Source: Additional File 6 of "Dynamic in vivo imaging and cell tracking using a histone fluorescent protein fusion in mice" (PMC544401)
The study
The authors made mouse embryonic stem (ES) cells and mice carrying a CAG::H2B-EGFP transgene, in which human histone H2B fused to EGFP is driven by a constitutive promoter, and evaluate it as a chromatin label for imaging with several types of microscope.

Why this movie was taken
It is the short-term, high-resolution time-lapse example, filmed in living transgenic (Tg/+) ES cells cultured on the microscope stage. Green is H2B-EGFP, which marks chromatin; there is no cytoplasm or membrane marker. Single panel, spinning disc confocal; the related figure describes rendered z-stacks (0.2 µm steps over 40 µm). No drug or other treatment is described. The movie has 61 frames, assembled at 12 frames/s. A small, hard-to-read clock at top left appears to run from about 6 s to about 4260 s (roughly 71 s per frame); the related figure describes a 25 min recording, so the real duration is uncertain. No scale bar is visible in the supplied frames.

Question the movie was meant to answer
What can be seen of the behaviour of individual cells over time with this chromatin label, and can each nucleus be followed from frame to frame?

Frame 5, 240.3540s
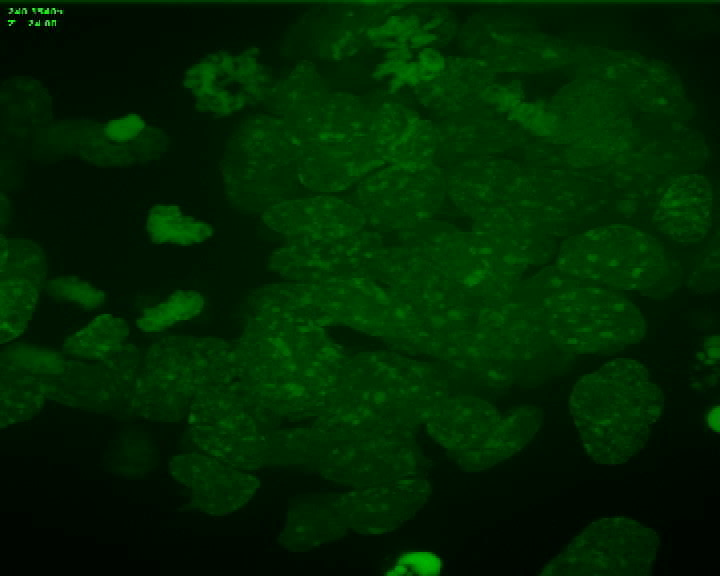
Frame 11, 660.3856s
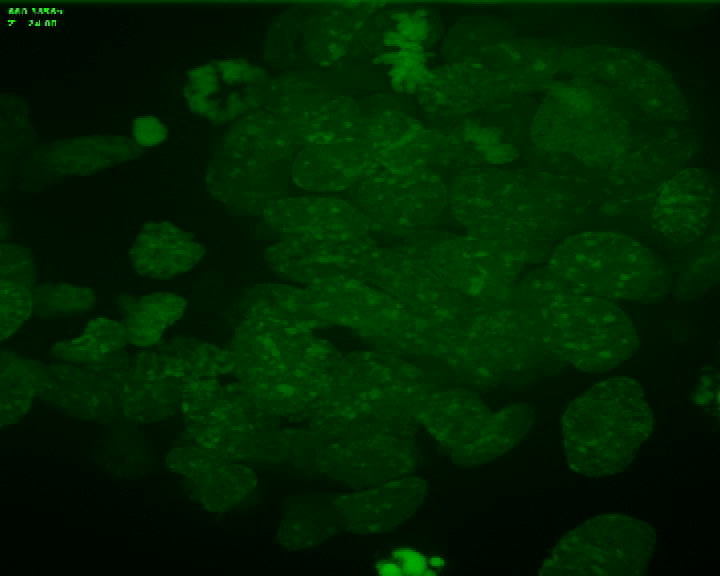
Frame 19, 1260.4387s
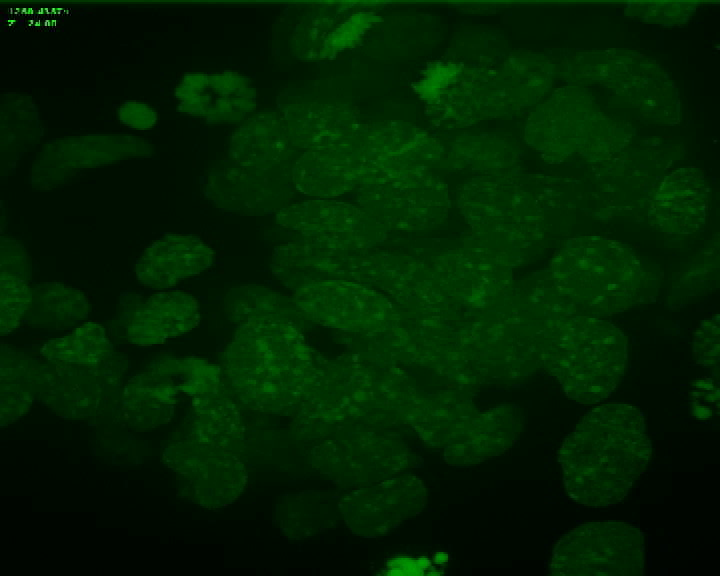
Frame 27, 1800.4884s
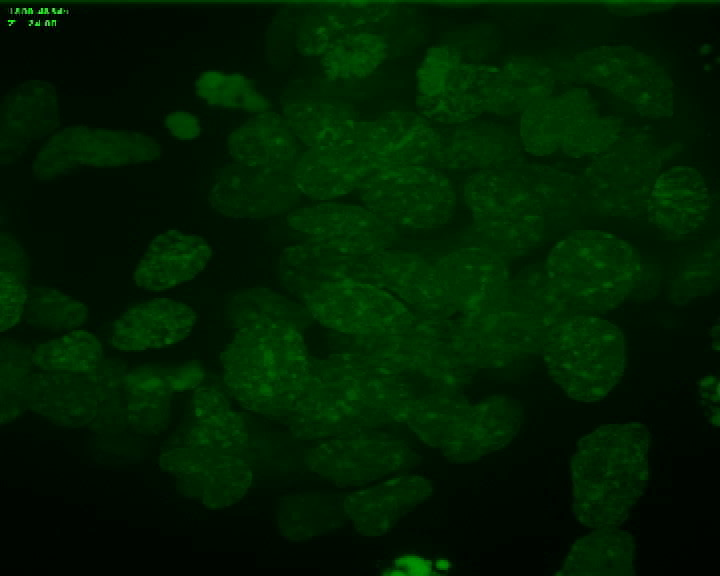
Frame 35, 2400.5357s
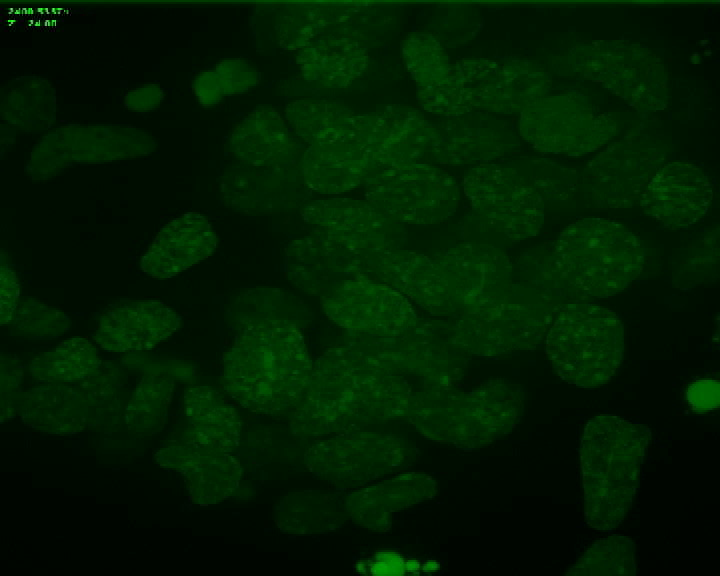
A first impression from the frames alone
One cell stays in a chromosome ring for the whole movie while neighbours divide. Seen: a lumpy chromatin mass opens into a ring by frame 5 (240 s) and is still one condensed ring at frame 61 (4260 s), with no sister sets seen separating. A nearby cell near the colony's top goes from plate to separated sets within minutes, in the same field and under the same light. Clock uncertainty cannot remove this difference. Inference: a cell-intrinsic delay, such as unattached kinetochores, a monopolar or otherwise faulty spindle, or uneven sensitivity to illumination. A flat ring that sometimes looks like a bar fits a bipolar plate with a hollow centre better than a spherical monopolar rosette, but a half-shell around one pole could look similar.

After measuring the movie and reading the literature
One mitotic cell stays condensed; others divide
In this 71-minute movie of mouse stem cells, one cell keeps its chromosomes condensed for at least 68 minutes with no separation seen in the filmed plane, while two cells a little further on divide within 18 minutes; damage from the imaging light is the likeliest cause but was not tested.

The decisive tests are missing: there is no full z-stack, no spindle marker and no light-dose control. What follows is one well-followed cell with an unproven cause.

That cell, at the colony's upper left edge, is thick-threaded at frames 1-3, a ring by frame 5, and a condensed ring at frame 61. The clock agrees with the published figure to about two minutes, so it stays condensed for at least 68 min. The paper's average for all of early prophase to cytokinesis is about an hour.

The description needs correcting. The ring often tips to a bar, and its projecting arms merge into smooth lobes by frame 36. 'Neighbours divide' also needs counting. Of four cells not yet separated at frame 1, two divide in view, at frames 8 and 15-16. The ring cell does not. The fourth, at lower left, forms a bar without clear separation, but it dims to interphase brightness by frame 29 and shows two bright pieces at frames 23-28; a sharpness test could not say whether it defocused, decondensed or divided. I do not count it as stalled.

Could the ring be one daughter of a division out of plane? Its brightness relative to interphase nuclei falls from 1.45 to 1.21 at frames 16-20, its area is smaller later, and the movie is probably one plane. These go against a simple arrest. For arrest, four of four measured daughters fall to about 1.05 within 10-15 frames, while the ring keeps 1.1-1.3, and its hole, for another 40. I give this rival about 17%.

The likeliest cause, about 50%, is the imaging itself. The stated stack implies about 200 exposures roughly every minute, and reference nuclei lose a third of their signal. In H2B-labelled human cells, strong 488 nm spinning-disc light prolongs mitosis, more in cells entering later. The ring cell was slightly less advanced than the two that divided, which fits but is far too few cells to show. Those two dividing on time under the same light speak against a uniform effect, so a cell-intrinsic fault or death in mitosis remains open (about 15% each).

The source figure marks this cell as entering or completing mitosis and stops at 25 min; the text says imaging did not affect cultures. The later stall is unreported for this dataset, but it is probably a single example of a known kind of imaging effect, useful mainly as a caution.

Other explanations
1. Out-of-plane anaphase, the ring being one daughter (about 17%). For: probably one optical plane ('Z 24.00'); brightness and area drop from about frame 16-20; outline smooths; level 1.2 lies near interphase. Against: no in-plane sister; 4 of 4 measured daughters reach about 1.05 within 10-15 frames, while the ring keeps 1.1-1.3 and its hole for 40 more frames. Needs the full stack, which is not available.

2. Death or chromosome collapse in mitosis (about 15%; could also be the end point of light damage). For: arms fuse into smooth lobes; debris nearby. Against: no fragmentation or ball by frame 61.

3. Cell-intrinsic fault such as unattached kinetochores, aneuploidy or a faulty spindle (about 15%). For: two cells divided normally under the same light. Against: nothing decisive; the ambiguous second cell is only a weak hint of a shared cause. Untestable with H2B alone.

4. Normal slow mitosis (about 3%). Against: at least 68 min condensed versus the paper's average of about 1 h for early prophase to cytokinesis (n = 30; only an average is given).

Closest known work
PMC10620154 (opened) is the nearest: in RPE1 and BJ-5ta cells with H2B-mNeonGreen on a spinning disc, high 488 nm light prolongs NEBD-to-segregation (about 20 to 29 min in RPE1), delays alignment, and later-entering cells are worse. Same: label class, microscope class, wavelength. Differs: human cells, dose-controlled, many cells, moderate delay. What is left as new here is only one unreported mouse ES example lasting over an hour, with no causal test.
PMC544401 (source, opened): marks the same cell to 25 min without noting the delay.
Abstracts only: PMC12738901 (mitotic timing as a phototoxicity readout), PMC8718804 (mitotic delay not a sensitive readout in PC3 cells; a caution), PMC12713330 (metaphase arrest after DNA damage), PMC11346515 (chromosomes become smoother in normal prometaphase).

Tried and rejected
My first claim that two cells stall was narrowed to one: the lower-left cell dims to interphase level by frame 29, shows two bright pieces at frames 23-28, and a sharpness test was uninformative. Clock error: rejected by matching Fig. 6a to the movie. Splices: only frames 1-2 are duplicates. Bleaching as the cause of apparent condensation: rejected by normalising to interphase nuclei, with daughters as the positive control. Integrated intensity as a test of chromatin loss: abandoned, because this is probably one plane and the mask breaks when the ring tilts. Automated count of condensed figures: confounded by debris and bright nuclei. A stringy nucleus at the right edge gave no evidence of mitotic entry. S7 and S8 gave no usable comparison.

